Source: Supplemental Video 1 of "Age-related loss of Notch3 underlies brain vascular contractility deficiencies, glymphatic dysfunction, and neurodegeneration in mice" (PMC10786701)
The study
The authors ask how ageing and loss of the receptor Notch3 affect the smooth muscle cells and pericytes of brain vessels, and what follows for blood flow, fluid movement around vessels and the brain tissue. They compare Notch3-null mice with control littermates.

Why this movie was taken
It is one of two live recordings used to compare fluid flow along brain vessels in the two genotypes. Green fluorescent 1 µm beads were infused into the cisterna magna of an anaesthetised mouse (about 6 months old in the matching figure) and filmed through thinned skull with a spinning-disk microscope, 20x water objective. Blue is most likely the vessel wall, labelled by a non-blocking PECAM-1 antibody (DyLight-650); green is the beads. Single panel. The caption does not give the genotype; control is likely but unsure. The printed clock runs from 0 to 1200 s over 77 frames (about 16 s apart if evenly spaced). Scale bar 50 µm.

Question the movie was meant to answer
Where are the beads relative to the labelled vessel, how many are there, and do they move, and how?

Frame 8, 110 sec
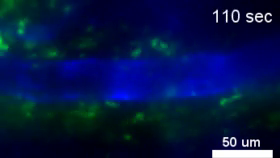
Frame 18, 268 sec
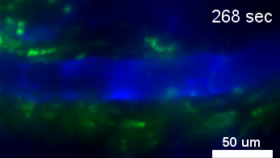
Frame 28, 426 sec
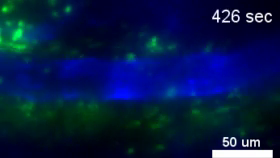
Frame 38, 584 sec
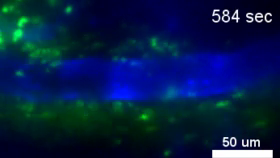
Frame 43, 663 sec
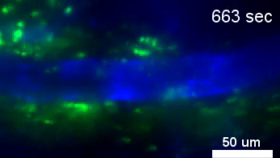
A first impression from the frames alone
Beads repeatedly cross the vessel's face at one site, linking the two flanking streams. Seen: oblique or steep streaks recur over the same part of the vessel (31-63, 331, 521-537, 790-805, 1090 and 1185 s), while beads over the left half are few, creep along the axis or stay fixed. One probable bead goes from over the vessel to the lower flank at 189-221 s. Faint PECAM-1 haze seems to extend above and below the vessel near this position, which might be another vessel out of focus, but this is weak. Inference: the two flanking spaces are joined here by a local passage above or below the vessel, guided by a crossing vessel, a membrane gap or a pressure difference between flanks. A steady one-way crossover would mean the flanks are not independent channels.

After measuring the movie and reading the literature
Beads run crosswise over one artery stretch
Over one short stretch of a mouse brain artery, beads in the surrounding fluid repeatedly move across the vessel's width instead of along it, mostly near one wall, which hints at a link between the two side streams, though no single bead was seen to go all the way across.

What is missing comes first. The finding says that beads cross the artery's face from one side stream to the other. Of 38 steep streaks in the lane, none spans the vessel; 3 reach the upper edge, 10 the lower wall, and 32 are centred in the lower half. Direction is also unproven: slow movements with both ends over the vessel are 6 down and 3 up (p=0.17), and lag correlation over the vessel is not significant in any of three lanes. A tempting 14 to 3 shrinks when compared with shuffled frames (8.4 to 4.9). With 16 s between frames and no depth, the movie cannot settle either point.

What is there is clear. Beads beside this artery mostly run along it. Over one stretch of about 34 µm they make steep streaks instead: 38 of 49 such signals on the whole vessel, in 28 of 77 frames and in every third of the recording. The result holds at four thresholds, and the same streaks pasted elsewhere were re-found 32-35 of 38 times. The neighbouring window to the left holds 8, so the edge is soft. The image does not drift. There are at least two parallel lanes, and some streaks bend into the lower axial stream.

One further pattern fits a junction. Upper-flank detections fall from 180 to 37 per 35 px where the lanes begin, while the lower flank stays dense. The remaining upper beads are no wider, so plain defocus is not the simple cause, but they are dimmer, so loss of light or depth remains possible. Fig. 9B control seems to be this vessel flipped, with the same loss.

I therefore favour a local fluid passage between the flanks at about even odds. A pocket or eddy fed only by the lower stream, or a second vessel suggested by loosely aligned blue haze, would also fit much of the data. The Notch3-null movie has one oblique train in 13 frames and no lane. All of this concerns one vessel in one movie.

The paper reports bead number, distance and speed, with no crossing in the passages read. PMC7979157 already states that tracks occasionally cross an artery, and PMC10351203 finds separate or narrowly joined lobes. What is left as new is only the recurrence at one fixed site.

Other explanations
- Local inflow, eddy or side pocket over the lower half of the vessel, exchanging beads only with the lower flank: about 20%. FOR: 32 of 38 streak centres are in the lower half; 10 of 38 reach the lower wall but 3 of 38 the upper edge. AGAINST: faint upper parts in frames 12-14, 35, 39, 69.
- Beads beside a second vessel or branch at another depth, not joining the flanks: about 18%. FOR: blue haze above at x~150-180 and below at x~170-180 and 210-240. AGAINST: 0 steep signals at x=180-260, y=25-45; the match of haze to lanes is loose; only 12 of 52 elongated signals are steep just below, at x=180-200.
- Open subarachnoid or subpial fluid above the artery, seen where focus or light allows: about 9%. FOR: uneven labelling and focus; the neighbouring window also holds 8 signals. AGAINST: left-half beads over the vessel are visible but axial or fixed; pasted streaks are re-found.
- Lumen beads or artefact: about 3%. FOR: overlap with the vessel in projection. AGAINST: no drift, lane and axial streaks in the same frames, holds at four thresholds.
- Two-way pulsatile motion with no net transfer is compatible with any of these. Frames are about 16 s apart and each may project several exposures (inference from trains in Video 2), so a streak has no readable direction.

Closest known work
- PMC7979157 (eLife 2021; opened, keyword passages), nearest: bead tracks around mouse pial arteries are mostly confined to the PVS, "occasionally crossing from one side of the artery to the other". Same: beads over an artery between flanks. Different: that text states real side-to-side crossing, which I could not show for any single streak; it does not, in passages read, describe one recurring 34 µm site or thinning of one stream there. That recurrence is what is left as new.
- PMC10351203 (Fluids Barriers CNS 2023; opened, keyword passages): pial PVS often two mostly or wholly separate lobes, or joined by a narrow channel. Static anatomy that would allow a local link.
- PMC6242982 (Nat Commun 2018; opened, keyword passages): bead flow along arteries, slow at bifurcations; no crossing lane in passages read.
- PMC9259669 (Nat Commun 2022; opened, keyword passages): fenestrated, variable pia around arteries; not bead crossing.
- PMC11291892 (Sci Rep 2024): search result only, not opened.

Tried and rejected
- One-way transfer: not supported. The raw 14 down to 3 up is partly produced by the linker (null 8.4 to 4.9); with both ends over the vessel it is 6 to 3, p=0.17. On the lower flank the same simple linking gave 135 right, 82 left despite clear rightward flow.
- Complete crossing in one streak: 0 of 38.
- Drift or repeated frames: none found. Detection bias along the vessel: rejected by pasted streaks. Threshold dependence: lane dominates at four thresholds.
- Blur as cause of upper-stream thinning: width does not change, but brightness falls; loss of light or depth left open.
- Left-border signals (x<4 px): excluded as edge artefacts. Stationary patch at about (172,92) and bead at about (195,94): not counted as movement.
- The reader's bead at 189-221 s: two separate slow beads in frames 13-15, not one track.
- Crossing vessel as guide: haze only roughly aligned, left open.
- Video 2 as a repeat: one oblique train, not a lane; null genotype, so no genotype claim.

